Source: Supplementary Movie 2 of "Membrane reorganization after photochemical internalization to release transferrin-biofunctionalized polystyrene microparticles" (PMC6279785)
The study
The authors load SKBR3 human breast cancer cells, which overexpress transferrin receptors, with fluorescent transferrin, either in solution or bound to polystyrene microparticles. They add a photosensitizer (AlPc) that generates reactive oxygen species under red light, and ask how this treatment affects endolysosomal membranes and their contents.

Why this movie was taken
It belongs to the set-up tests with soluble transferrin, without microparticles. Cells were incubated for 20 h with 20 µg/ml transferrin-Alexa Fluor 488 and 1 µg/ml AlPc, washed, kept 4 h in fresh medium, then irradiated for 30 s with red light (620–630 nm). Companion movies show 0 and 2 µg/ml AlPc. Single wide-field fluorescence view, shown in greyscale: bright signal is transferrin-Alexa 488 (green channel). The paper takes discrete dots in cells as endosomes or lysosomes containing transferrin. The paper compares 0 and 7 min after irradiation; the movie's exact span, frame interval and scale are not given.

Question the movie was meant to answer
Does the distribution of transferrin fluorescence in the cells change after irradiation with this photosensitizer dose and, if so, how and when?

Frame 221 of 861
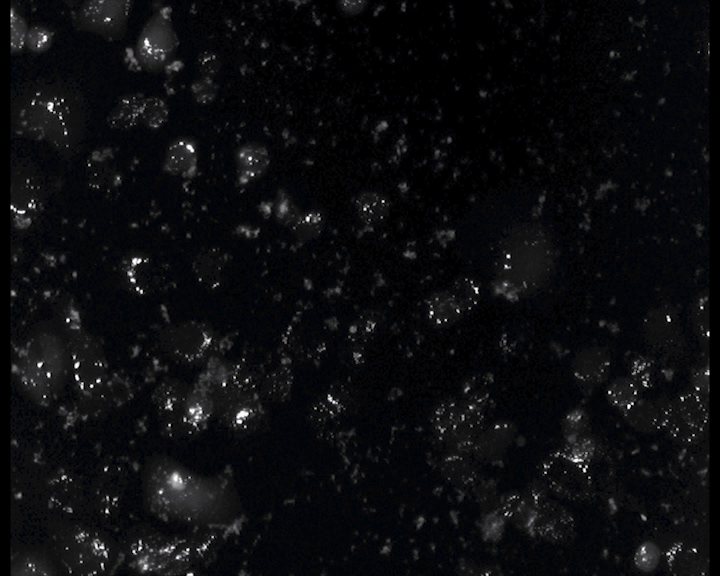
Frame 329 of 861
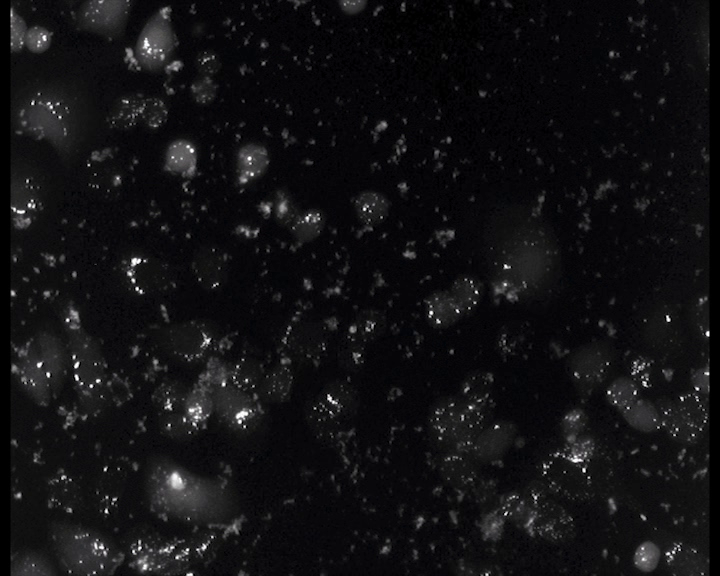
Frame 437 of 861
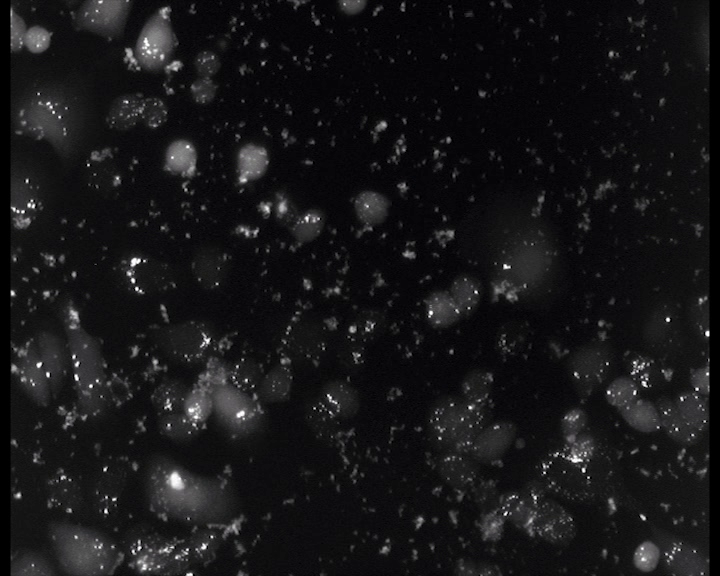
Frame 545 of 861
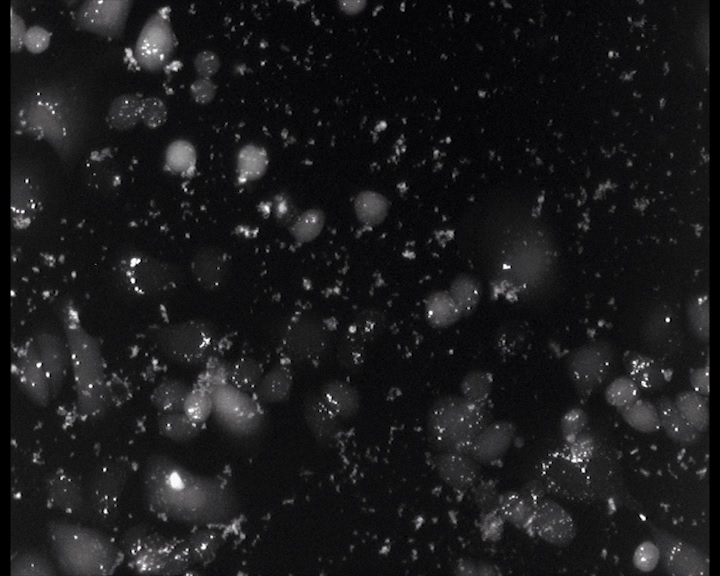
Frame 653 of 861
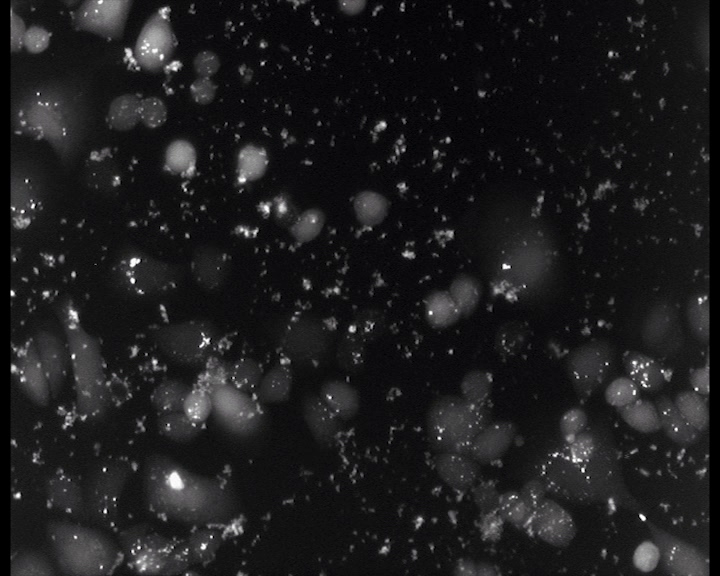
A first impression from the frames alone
Loss of one heavily loaded endolysosome coincides with filling of a whole cell. In each of these cells a very bright punctum disappears within a few frames (about 260, 475 and 650), and the cell body brightens in the same short window while neighbours do not. Endolysosomes therefore seem able to empty as single, near all-or-none events, not only by seeping. One compartment may supply much of a cell's released label, especially if dilution relieves Alexa 488 self-quenching. The rest of the field keeps its own timing, so an illumination step cannot explain the coincidence. The punctum lost from the oval cell lies at a cell border, so which cell owned it is uncertain.

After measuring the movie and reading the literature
Some single vesicles empty abruptly into their cell
After light treatment, a bright transferrin-filled dot vanished between one video frame and the next while the cell around it, and not the neighbouring cell, brightened at the same moment in all three cells named, although most of the other 133 abrupt dot losses in the movie gave no clear brightening of the cell by themselves.

What counts against a general claim comes first. Vesicle rupture, vesicle identity and dye self-quenching cannot be tested in this movie: it has no membrane-damage reporter, no calibration and a clipped display. Most abrupt dot losses do not visibly light up a cell: only 17 of 136 here and 12 of 148 in the 2 µg/ml movie exceed the 99th percentile of chance. Of 56 brightened cells, 27 show no resolved jump, and jumps make up a median 13% of the rise.

The reader's three events are nevertheless real, 3 of 3. In the oval cell the dot falls between frames 251 and 255 while the cell rises from 24 to 38 grey levels; its touching neighbour stays at 37-38. At the right edge the cell goes 37, 50, 56 over frames 475-479. The upper cell goes from 39 to 46 by frame 651, with a small lead of 2 levels at frame 649. The recording is interlaced, and in two of the three the lines in which the dot is gone are the lines in which the cell is bright, so both changes fall between the same two fields. Difference maps show the gain filling one outline. The clump of doubtful ownership lies on the edge of the oval cell that filled. Movement, defocus or a lamp step would not do this.

Beyond these cells, dot losses are accompanied by a small brightening on average: ring step median 2.0 against 0.33 here, 2.33 against 0.67 at 2 µg/ml. The control had 0 stationary losses. That is one dish per dose. Nearby dots were not lost together more often than chance, though pairs were few.

The claim that one compartment may supply much of a cell's label is narrowed. It was 21-44% of the net rise in the three named cells, but the largest jump was a median 10% over 56 cells. All three were already brightening. Substrate specks also brighten 2.5-fold, so part of the slow rise may not be release. Apparent gain exceeded loss in 8 of 8 large-step events. Dequenching would explain that; so might display mapping and wide-field blur.

The source paper gives only rapid diffusion and dot counts at 0 and 7 min (Fig. 1; supplement). The nearest paper I opened, PMC4685267, already shows single dots losing cargo within seconds after light, always with spread into the cytosol. What remains new is the case: soluble transferrin with free AlPc in SKBR3 cells, timed to a field in two events. Whether the red dose or the blue imaging light triggers late events is open.

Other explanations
1. Dot moves or defocuses: excluded for 3 of 3 (no displaced spot; it would not fill a cell). 2%.
2. Illumination, gain or codec step: excluded for 3 of 3, since neighbours and background stay flat and combing, where present, is confined to one cell. Such a step does exist elsewhere (frame 149), so small steps in dark cells are unsafe. 2%.
3. Seepage with a coincident step: same-field timing in 2 of 3 excludes it for those; the upper cell's 2-level lead at frame 649 is weak evidence for a brief leak first. Graded or unresolved release remains the main description for most cells.
4. Cell-wide collapse: most other dots survive the step; close pairs are no more synchronous than chance (3 versus 3.5 expected, p = 0.69; movie 3: 1 versus 3.6). Few pairs, so low power. 5%.
5. Blue imaging light acting through AlPc, rather than the 30 s red dose, triggers the late events: not excluded; no AlPc dish without red light was filmed. Blue light plus Alexa 488 alone gave 0 stationary losses. 25% as a contributor.

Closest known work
Nearest opened: PMC4685267 (CPP-photosensitizer PCI, 2015). FAM-shRNA at single endosomal dots rose, then 'suddenly decreased to the original level within a few seconds', always with dispersion into the cytosol. Same: abrupt single-dot loss with cytosolic release after photosensitizer and light. Different: carrier-linked sensitizer, RNA cargo, CHO cells, 5 s sampling. Left as new: only the case (soluble transferrin, free AlPc, SKBR3), the same-field coincidence in 2 events and the share of a cell's rise in 3 cells.
PMC3056768 (opened): TMR-TAT escapes individual organelles on illumination and spreads within seconds; the dye is itself the sensitizer.
PMC7156650 (opened): drug-induced damage gives sudden dextran loss within about 3 s, marked by galectin-9.
PMC9968291 (opened): individual siRNA release events quantified in the cytosol.
PMC7793540 (PCI mechanism review; keyword search only, no match).
de Bruin 2008 (not opened; known through PMC4685267): Alexa 488-dextran with free TPPS2a. Possibly nearer still, which would reduce the novelty further.

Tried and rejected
Most of each cell's glow comes in steps: rejected, median 13%, 27 of 56 cells with no jump.
Every dot loss gives a cell step: rejected, 17 of 136 and 12 of 148 above the null 99th percentile.
Jump counting as evidence by itself: rejected, it also flags 3 of 5 brightened objects in the control.
Automatic combing as general proof of field-scale speed: only 2 of 55 jumps (main) and 4 of 105 (movie 3) flagged.
Synchronous rupture of neighbouring dots: not above chance.
Upper cell's jump at frame 149 as a burst: rejected as a codec dark-level step.
Dots brightening before bursting as swelling or pH change: not used, since substrate specks also brighten 2.5-fold while control dots dim 31 to 23.
First detector run gave no output and was repeated.

